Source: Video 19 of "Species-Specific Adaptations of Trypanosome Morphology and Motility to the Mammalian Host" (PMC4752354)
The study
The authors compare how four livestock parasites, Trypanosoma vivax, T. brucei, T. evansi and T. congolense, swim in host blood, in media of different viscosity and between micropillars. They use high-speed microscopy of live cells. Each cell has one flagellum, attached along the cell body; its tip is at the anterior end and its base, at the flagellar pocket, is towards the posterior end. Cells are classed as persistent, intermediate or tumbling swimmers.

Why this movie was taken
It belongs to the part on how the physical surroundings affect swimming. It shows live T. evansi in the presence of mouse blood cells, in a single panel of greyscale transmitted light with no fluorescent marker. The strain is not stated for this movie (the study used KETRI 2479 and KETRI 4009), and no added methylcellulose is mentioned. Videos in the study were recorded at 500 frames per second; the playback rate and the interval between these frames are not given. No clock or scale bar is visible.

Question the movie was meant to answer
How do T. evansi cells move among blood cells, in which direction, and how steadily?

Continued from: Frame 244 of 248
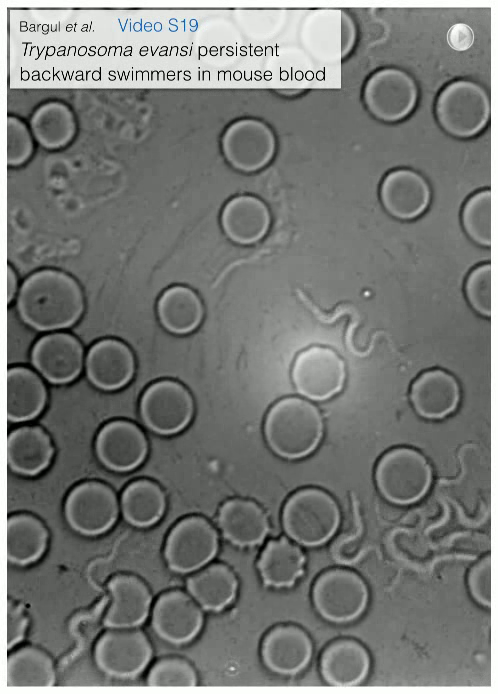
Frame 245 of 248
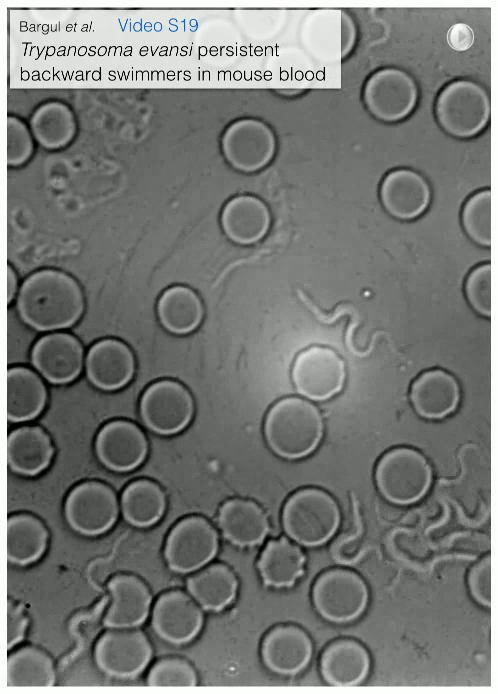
The trypanosomes and red cells did not change over this step because frame 245 repeats frame 244, and the movie stays frozen there to its end. The open-fluid parasite still lies along the outer side of the bean-shaped red cell, its thick, probable posterior end ahead and its thin end trailing, and the red cell's hollow stays where the body touches it.

The stillness is therefore not a pause in flagellar beating. It adds nothing on wave direction or speed, and posterior-first swimming still rests on the earlier intervals.

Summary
Each *T. evansi* cell turns the bending of its attached flagellum into whole-body waves. These push the cell with its thick, probable posterior end in front while the thin flagellar end trails. Times are frame numbers because the movie has no clock; about every fifth frame is a repeat, as are the last four. Bends ran from thick to thin end in the wedged cell from the start (14–61). In the open-fluid cell (59–81) they stayed almost fixed in the fluid while the body slid through them, moving it roughly half a red-cell diameter per beat.

Red cells set how far each beat carried a parasite. The wedged cell gained ground to about frame 85, then mostly folded and tangled with the lower-right cell. From about 195 it worked free and crossed open fluid thick end first (to about 230). The open-fluid cell was deflected at a scalloped red cell (97–120), crossed clear fluid (142), entered the cluster (164), emerged from a slit (201) and slid around the next red cell (244). The right-hand cell rounded a red cell, folded against it at the edge (97–116) and turned back inward, still thick end first (142–164). The formerly folded cell mostly pivoted, with small gains near 192 and clearer travel near 244. Red cells dented at contacts and usually rounded up on release.

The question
The movie answers most of it. Direction is well supported: traceable cells advanced thick end first, and none visibly switched its leading end. The open-fluid parasite shows this best (frames 85, 142, 185, 201 and 244), with support from the wedged (40–85, 196–230), lower-right (61, 142), right-hand (142–164) and a top-right parasite (85–164). Direction was steady but progress was not: parasites stalled, folded, pivoted or drew back (109, 120, 176, 210). "Persistent" therefore describes the leading end better than the speed.

Polarity is inferred from body shape, without a flagellar-pocket or tip marker. Overlap hid some directions at the right edge, few cells could be followed, and the title supplied the classification beforehand. Speed and beat frequency cannot be given without time and length scales.

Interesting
First, base-to-tip beating continued both in open fluid (59–81) and in stalled cells (109–120, 176), with no visible reversal. In *T. brucei*, sustained backward swimming was seen only in confinement or raised viscosity, and was proposed as an escape from trapping (PMC3499580). Here the beat direction seems insensitive to individual contacts, although crowding or a thin film could have set it before recording. My confidence is moderate. Tracking waves at the full 500 frames per second in cells with a marked flagellar base, before and after contact with micropillars, would test this.

Second, these parasites plainly dent red cells, whereas that *T. brucei* study reported that red cells were displaced but not deformed. The difference could lie in the parasite, the red cells or the preparation. A crenated red cell also lost its scalloping as the open-fluid parasite pressed on it (compare 164, 192 and 210) and stayed smooth to 244. The neighbour it was pushed against smoothed too (201–221), while untouched crenated cells stayed spiky. Mechanical stretching or reshaping is therefore likelier than a general focus or chemical change, but the cause is not shown. Longer imaging after the parasite leaves, with inert probes applying similar force, would test it.

Third, parasites repeatedly met and tangled at the right. The wedged and lower-right cells moved little while entangled (164–192), and the wedged cell travelled once free (196–221). They may hinder each other, adhere, or simply meet in shared gaps. My confidence is low. Varying parasite density and red-cell spacing, with individually labelled cells, would tell these apart.

